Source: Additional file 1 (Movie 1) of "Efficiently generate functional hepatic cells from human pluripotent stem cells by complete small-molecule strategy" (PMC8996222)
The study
The authors test combinations of small molecules, in place of expensive growth factors, for turning human pluripotent stem cells first into definitive endoderm and then into liver-type cells. They compare several cocktails for the first, 3-day endoderm step.

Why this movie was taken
It follows up one of these cocktails, CILy: CHIR99021 (activates Wnt signalling), IDE1 (a small molecule used in place of Activin A) and LY294002 (inhibits PI3K). The culture was treated with CILy and then taken on into the later phase of the hepatic differentiation procedure, when it was filmed. It is a single-panel, transmitted-light view that looks like phase contrast; no fluorescent marker is described, so the colours report no label. The paper uses the H1 embryonic stem cell line and the UC15 iPSC line; which one is shown is not stated (probably H1). The exact day, frame interval, playback speed and magnification are not given, and no clock or scale bar is visible in the frames supplied.

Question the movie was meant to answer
What do cells in a CILy-treated culture look like, and how do they behave, at a later stage of the procedure?

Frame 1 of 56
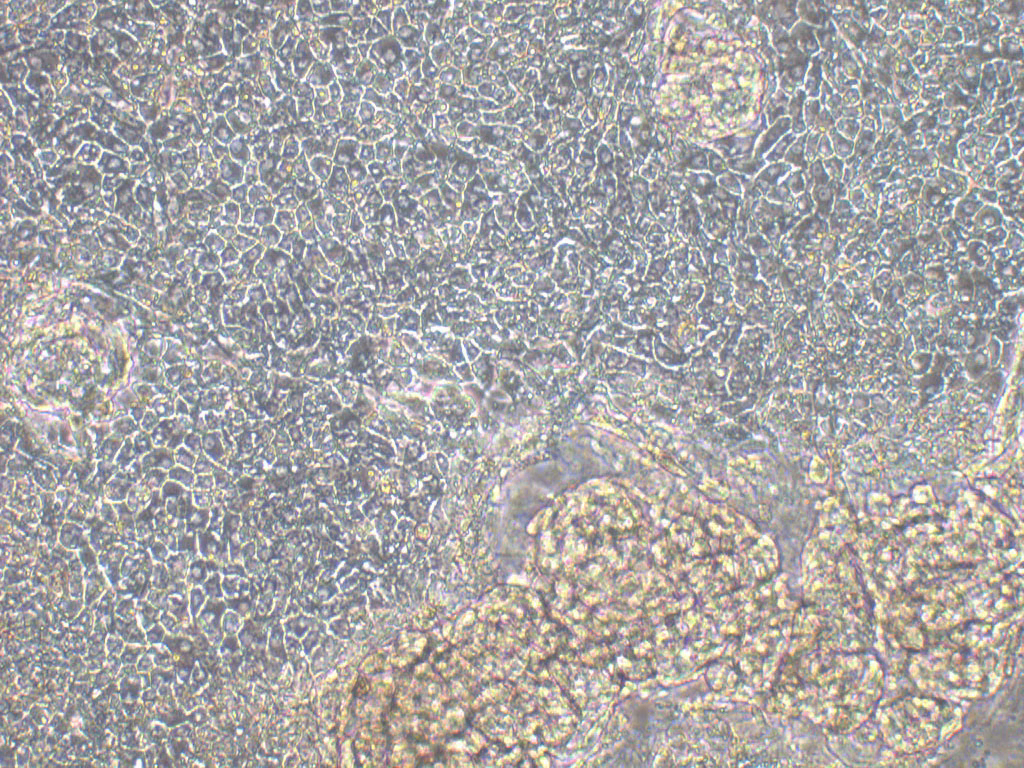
Two tissue forms share this dish: a flat epithelial sheet and thick, multilayered cell masses embedded in it. CHIR99021 stabilises β-catenin, which in pluripotent cells drives a primitive-streak-like state; strong Nodal/Activin-type signalling then favours endoderm, and lowering PI3K activity helps cells leave pluripotency. Weaker Activin-type input can leave the same Wnt-induced progenitors free to become mesoderm, including cardiac or stromal lineages. Whether IDE1 supplies enough of that signal is a fair question, so the movie tests how uniform the later culture's identity and behaviour are.

At this moment most cells form a confluent, tightly packed polygonal layer, many with a visible round nucleus and dark, granular cytoplasm, joined along sharp, phase-bright borders. That is hepatocyte-like packing, and the brightest borders could be canaliculus-like spaces, but shape alone cannot prove hepatic fate. The large lobed mass and the smaller round clusters are probably cells piled up in three dimensions, with elongated, fibroblast-like cells apparently wrapping their edges. Smooth, cell-poor pockets beside the large mass may be fluid-filled spaces or places where tissue has pulled away. The masses could be overgrown endoderm, residual undifferentiated cells or mesodermal derivatives; a single frame cannot show whether any of them move.

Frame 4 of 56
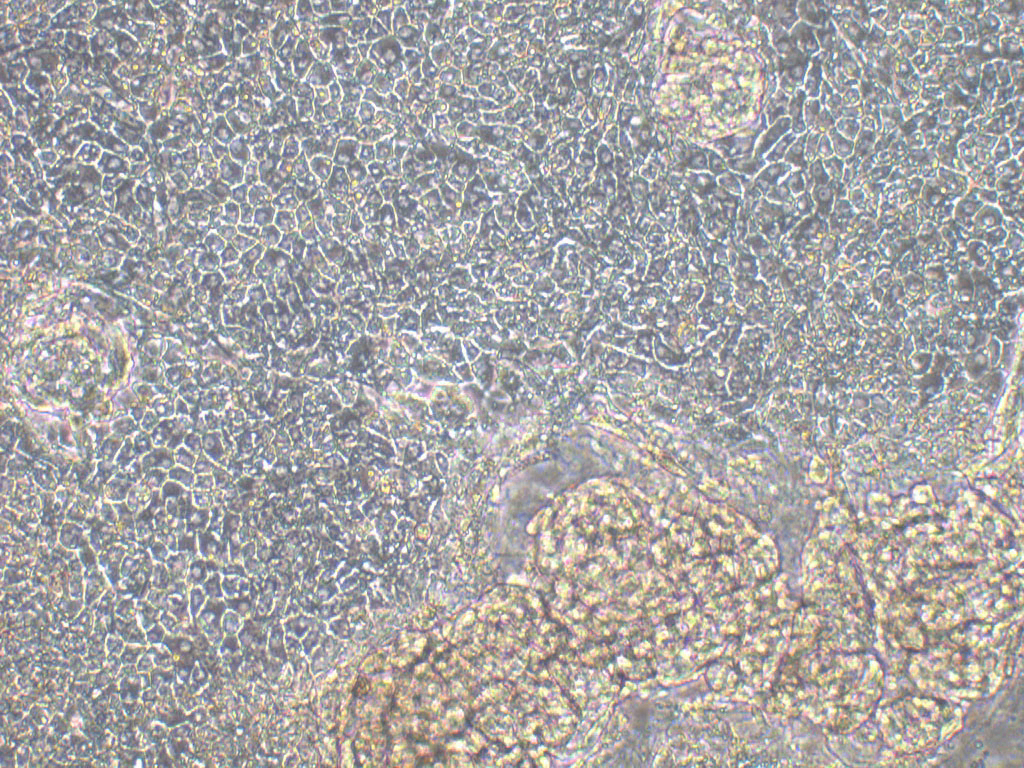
A small, irregular patch of raised tissue in the sheet shortens over this interval. It lies between the left cluster and the smooth pocket, ending at a fold with radiating strands. Its cells are drawn toward a common centre by up to about a tenth of an epithelial cell's width, and the fold and the near wall of the pocket are pulled the same way, more weakly. The polygonal cells away from the patch keep their positions and neighbours, so dish drift does not explain it.

That pattern fits contractile cells within or beneath the patch pulling on the tissue they are attached to. Cardiomyocyte-like, smooth-muscle-like and strongly contractile stromal cells could all do this, and only the speed and reversal of the pull could begin to separate them. Epithelial rearrangement is unlikely, because no cell changes neighbours.

The two small clusters show no clear shape change, and the large mass does not shorten as a whole. Their rest says little about their nature, since contractile tissue looks the same between beats.

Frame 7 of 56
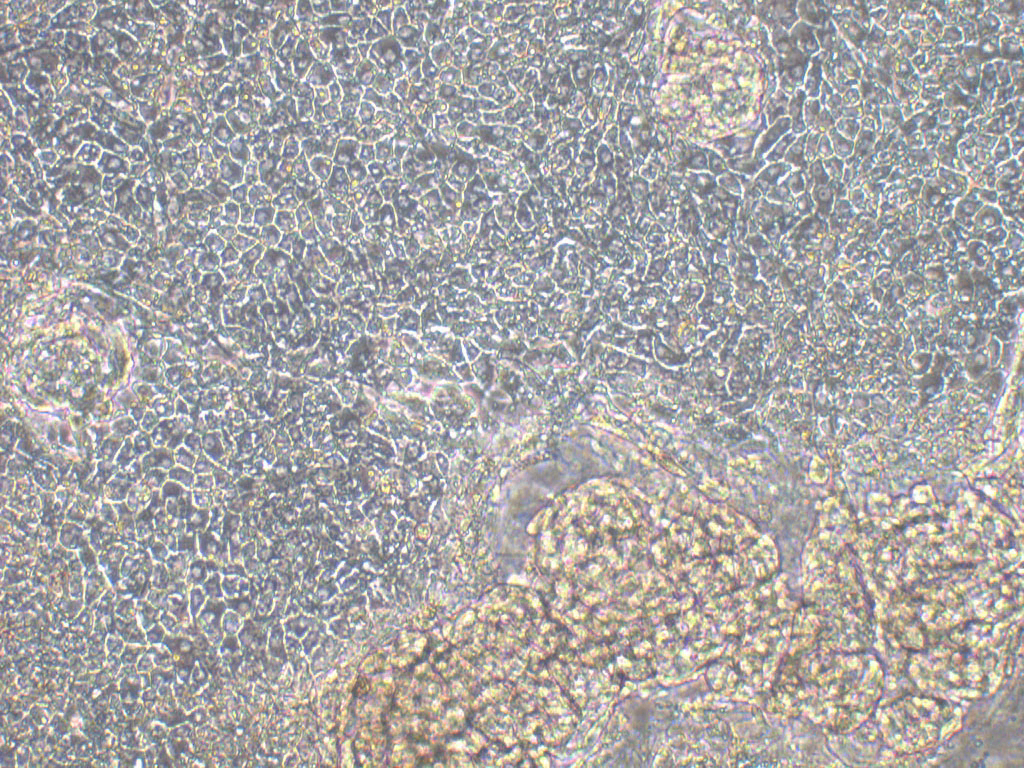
The contractile patch beside the pocket lets go: its cells, the fold and the near pocket wall return to where they were in frame 1. A pull that recovers completely over one interval fits shortening followed by relaxation. Growth, migration or steady detachment would have left the tissue displaced.

If the cells are cardiomyocyte-like, calcium is probably being cleared from the cytoplasm while stretched neighbouring tissue and matrix pull the patch back to length. Smooth-muscle-like or stromal cells are not excluded, because one cycle without a clock does not give the speed. The fold with its strands probably marks where the patch is anchored, since it moves with it in both directions.

The upper small cluster may be drawn in very slightly, but by so little that I would not call it a beat. The large mass and the polygonal sheet hold their places, so any force so far has been local to the patch.

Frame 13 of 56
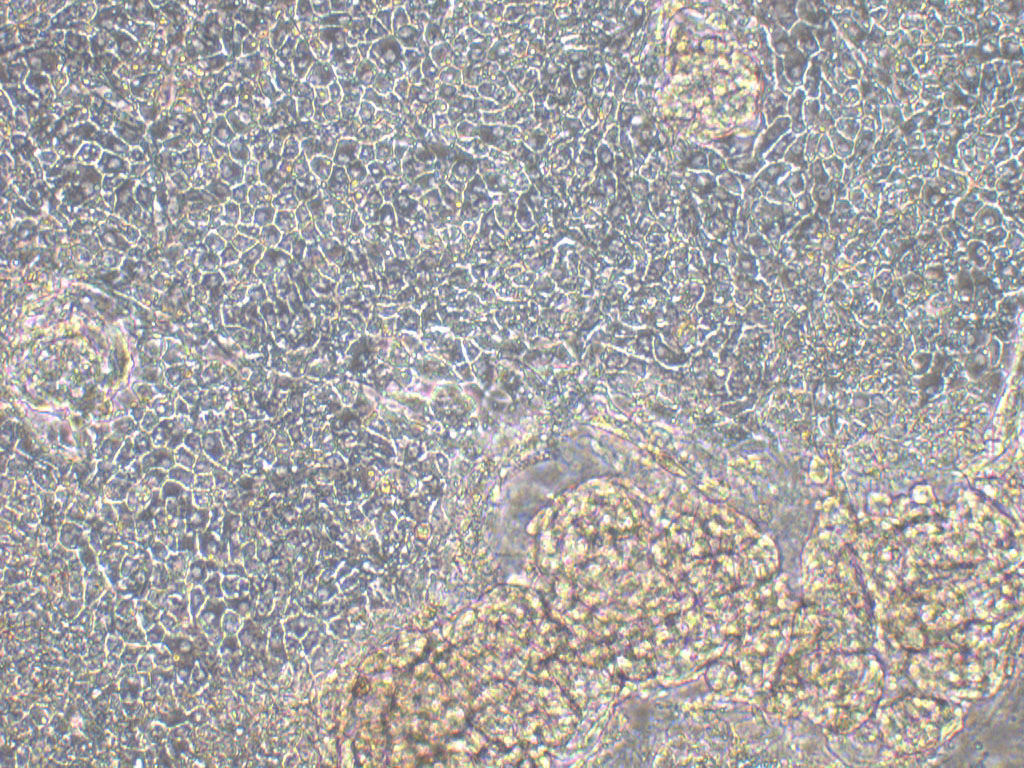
The small round cluster set in the upper part of the sheet contracts strongly. It is essentially at rest partway through the interval, then by frame 13 its cells have been drawn in from both sides toward a line through its centre, by up to about a fifth of an epithelial cell's width. The nearest polygonal cells are tugged inward by only a few percent of their width, and those two or three cells away do not move. A focus change across the field would not give this inward convergence.

The cluster therefore probably contains cardiomyocyte-like cells that shorten together on a calcium rise, transmitting only a little of that force to the attached epithelium. That would fit some Wnt-induced progenitors having become mesoderm, but motion alone cannot prove cardiac identity.

The contractile patch beside the pocket stays relaxed, as does the left cluster, so the upper cluster shortens on its own. The large mass is still apart from a slight outward shift at its far end, perhaps pulled from outside the field.

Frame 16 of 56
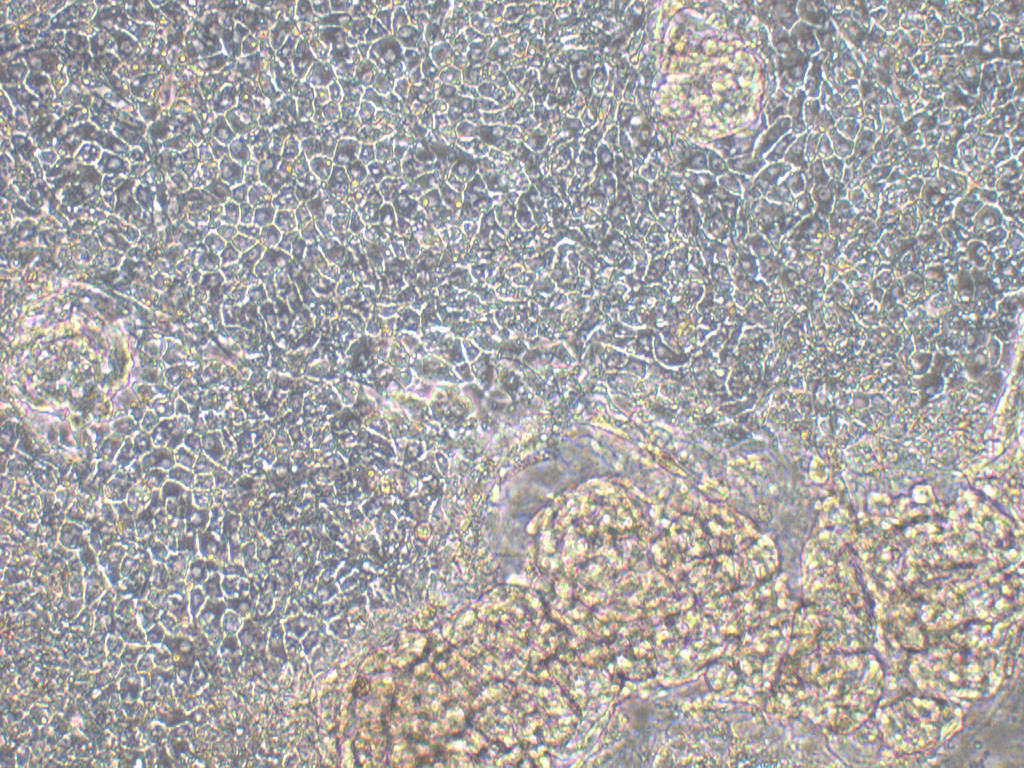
The upper cluster relaxes while the patch beside the pocket contracts again. The cluster's cells spread back to the arrangement they had in frames 1 and 10, and the neighbouring polygonal cells, which had been tugged slightly inward, return too. That recovery makes frame 13 the shortened state and this one the resting state, and it is hard to explain by growth or migration.

The patch meanwhile draws its cells toward the same centre as in frame 4, again by about a tenth of an epithelial cell's width, and pulls the fold and the near pocket wall with it. A second, matching pull from the same place argues for a fixed group of contractile cells and against random fluctuation.

The two sites were in opposite states at both frame 13 and frame 16. They probably follow separate pacemaker-like cells, although slow conduction between them could also give a lag. The left cluster and the large mass do not take part, and the surrounding epithelium keeps its neighbours.

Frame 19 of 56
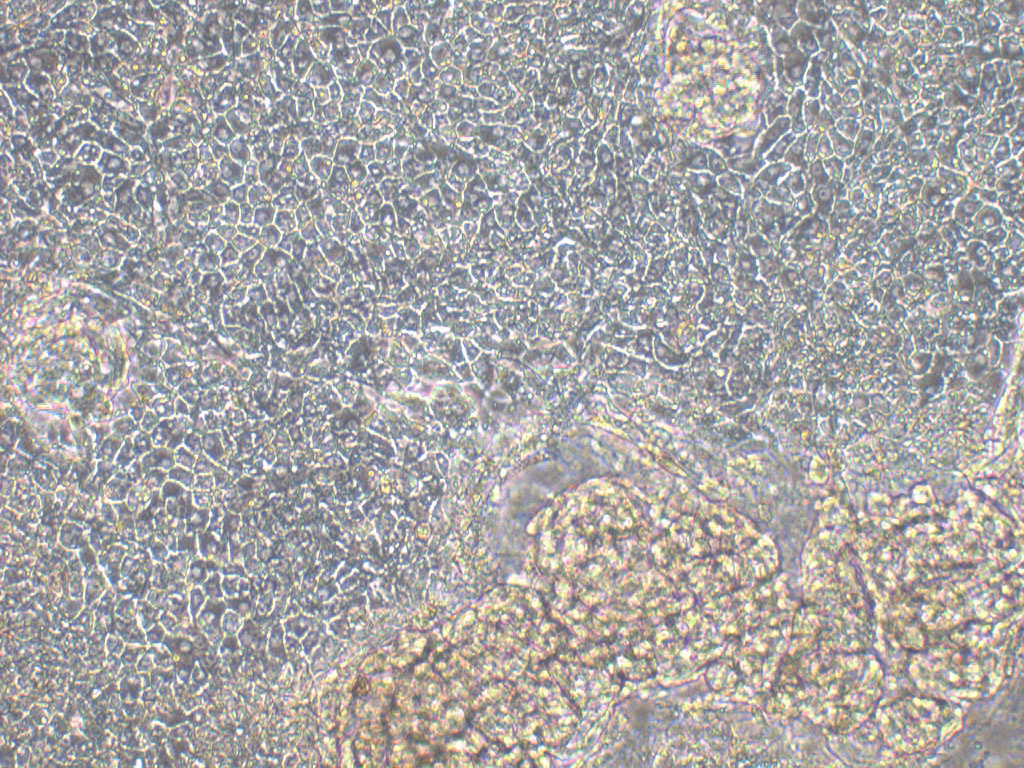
Both small clusters shorten in the same interval, and the patch beside the pocket relaxes. The upper cluster's cells draw in along the same lines as in frame 13, slightly less far. The left cluster now contracts too, its rim and inner cells moving inward by just under a tenth of an epithelial cell's width. Its crisp ring and round-cell texture look smeared because the tissue moved while this single image was being captured, so the motion is fast. The polygonal sheet between them stays sharp and in place.

Such quick, inward, local movement is what cardiomyocyte-like cells shortening on a calcium rise would produce. If the two clusters are coupled, excitation might pass through connecting cells, but the upper cluster contracted at frame 13 without the left one. Two independent beaters coinciding, or conduction that sometimes fails, are therefore at least as likely.

The large mass and its pocket stay still in this interval.

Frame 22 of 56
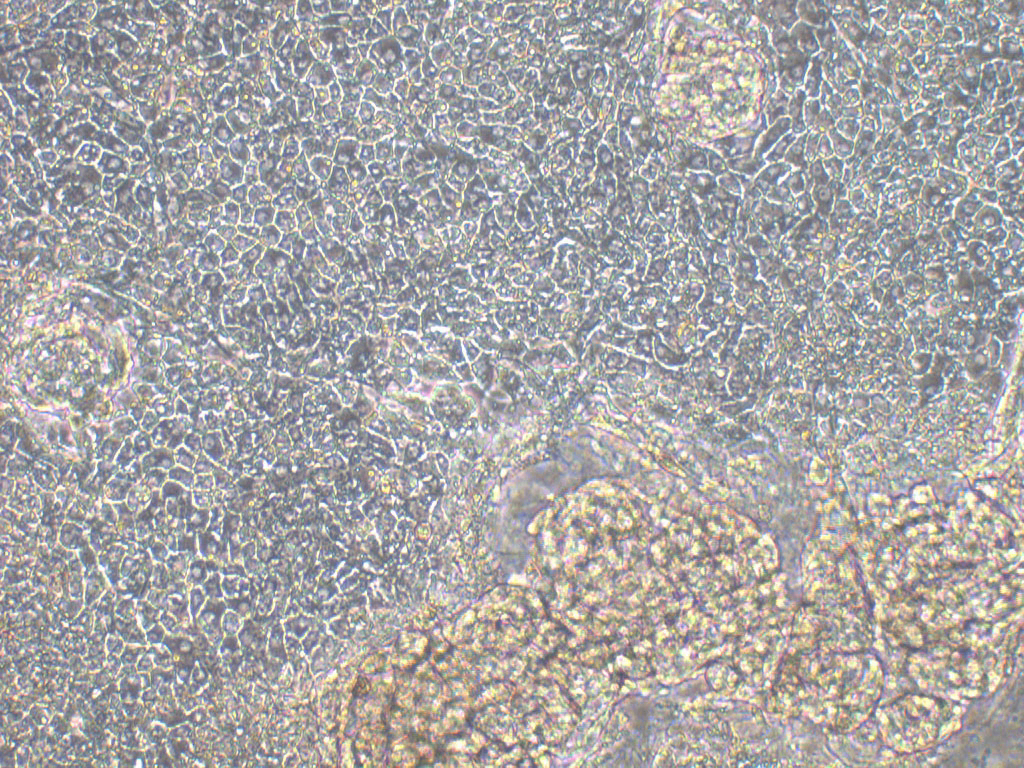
The large lobed mass contracts, while both small clusters relax. Across the whole mass the cells move inward: the rounded lobe's free edge draws back from the pocket, its underside lifts toward it, and the neighbouring lobes on either side converge on centres of their own. The shifts reach about a tenth of an epithelial cell's width and spread over far more tissue than in any small cluster. Fine smearing inside the lobes shows that they moved while the image was being captured. The polygonal sheet beyond does not move, so this is not drift or refocusing.

The mass therefore probably contains many contractile, cardiomyocyte-like cells, coupled well enough for its lobes to shorten in the same moment. Several centres of convergence suggest that separate bundles share the excitation.

The small clusters' recovery fits calcium being cleared while elastic tissue restores their shape. Because they rest as the mass shortens, it does not appear to share their beat; a delayed wave spreading from one to the other remains possible.

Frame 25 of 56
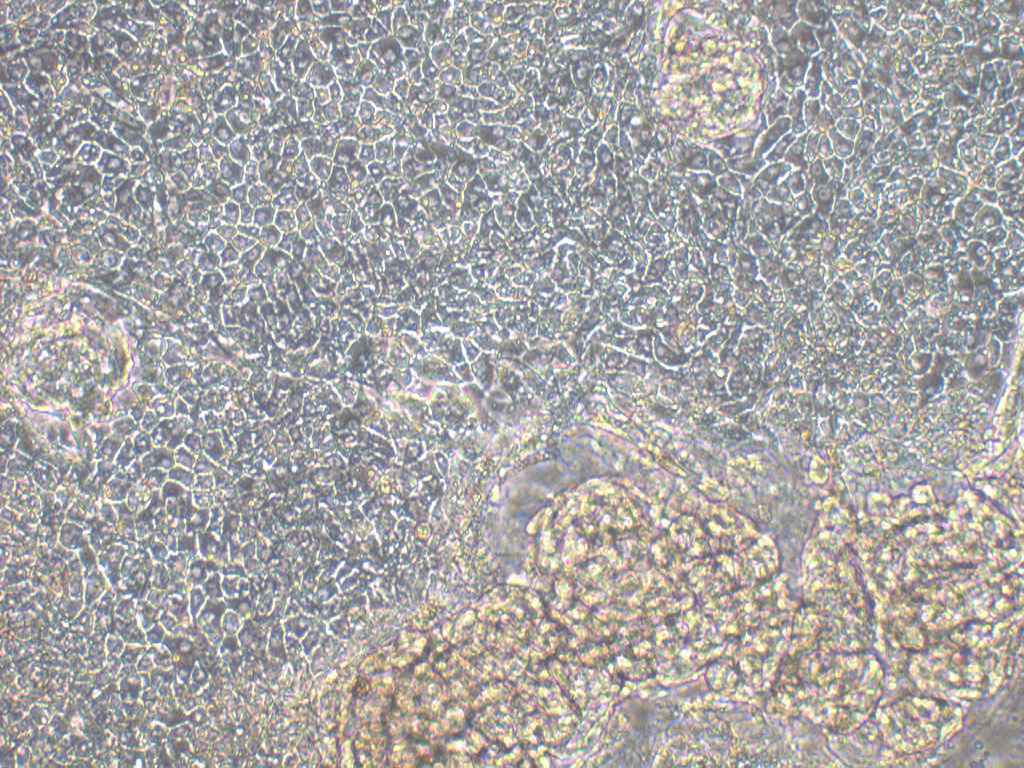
The large mass relaxes and the patch beside the pocket contracts for the third time. The lobe's free edge moves back out toward the pocket, and the lobes return to the arrangement they held before frame 22, so the mass has gone through a complete shortening and recoil. A whole tissue returning to its resting shape fits contraction; slow growth or a settling tilt does not.

The patch's cells draw toward the same centre as in frames 4 and 16, again carrying the fold and near pocket wall with them. The lobe tip facing the patch is shifted slightly the same way, so part of that pull probably crosses the pocket's edge.

The upper cluster is also drawn inward slightly, much less than in frames 13 and 19, and was probably caught early or late in a beat. The left cluster rests. The four sites thus come and go in different combinations, which favours separate pacing over one beat shared by the culture.

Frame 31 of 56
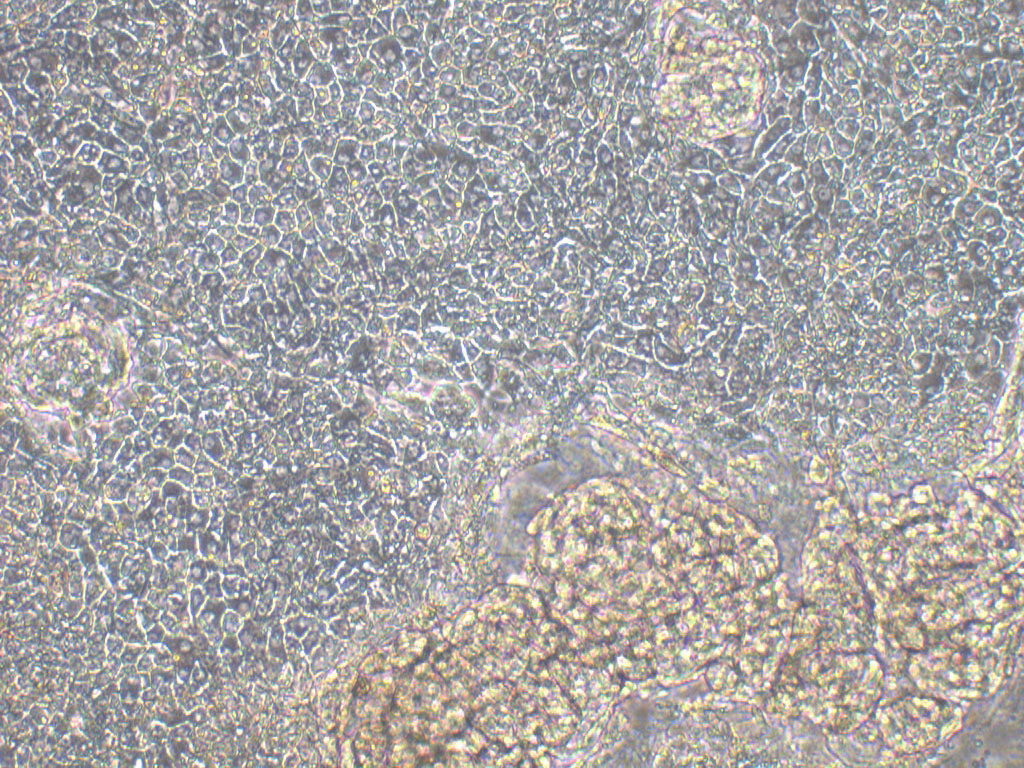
Every contractile site comes to rest. By frame 28 the patch beside the pocket has let go, with the fold and pocket wall back in place, and the upper cluster's slight inward draw has recovered. The left cluster and the large mass hold their relaxed shapes. All four sites are resting together, as in frames 1 and 10, which shows that the shared relaxed shape is the state to which the tissue returns after each pull.

If these sites contain cardiomyocyte-like cells, they are probably between beats, with cytoplasmic calcium low and elastic tissue holding their length. Simultaneous rest is also expected of independent beaters that spend most of their time relaxed, so it is no evidence for a common pacemaker.

Frame 31 is the same captured moment as frame 1, so the recording appears to start over here. Whatever follows as a repeat cannot count as a new beat. The polygonal epithelium keeps its borders and neighbours throughout.

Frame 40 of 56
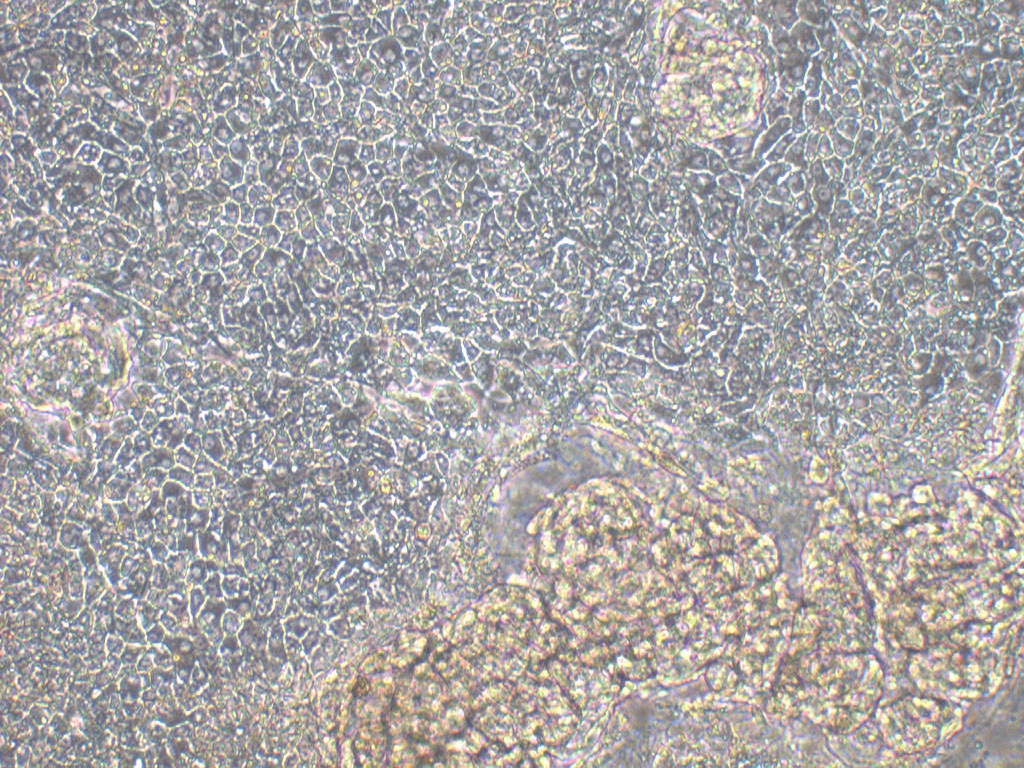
The patch beside the pocket shortens and recovers again while the rest of the culture stays near rest. At frame 34 its cells are drawn toward their centre and the fold and near pocket wall follow; by frame 37 they are back, and at frame 40 nothing is contracting. These are the same captured moments as frames 4, 7 and 10 played again, so they do not add a new beat or show that the rhythm repeats.

What this stretch does show is the order of events: the patch can complete a contraction with the two small clusters and the large mass relaxed. Its force is therefore probably generated in or under the patch itself and not borrowed from its larger neighbours.

The upper cluster is at most drawn in very slightly at frame 37, and the left cluster keeps its ring. The large mass holds its edge against the pocket. The polygonal cells keep their borders and neighbours, as expected of an epithelium that does not drive this motion.

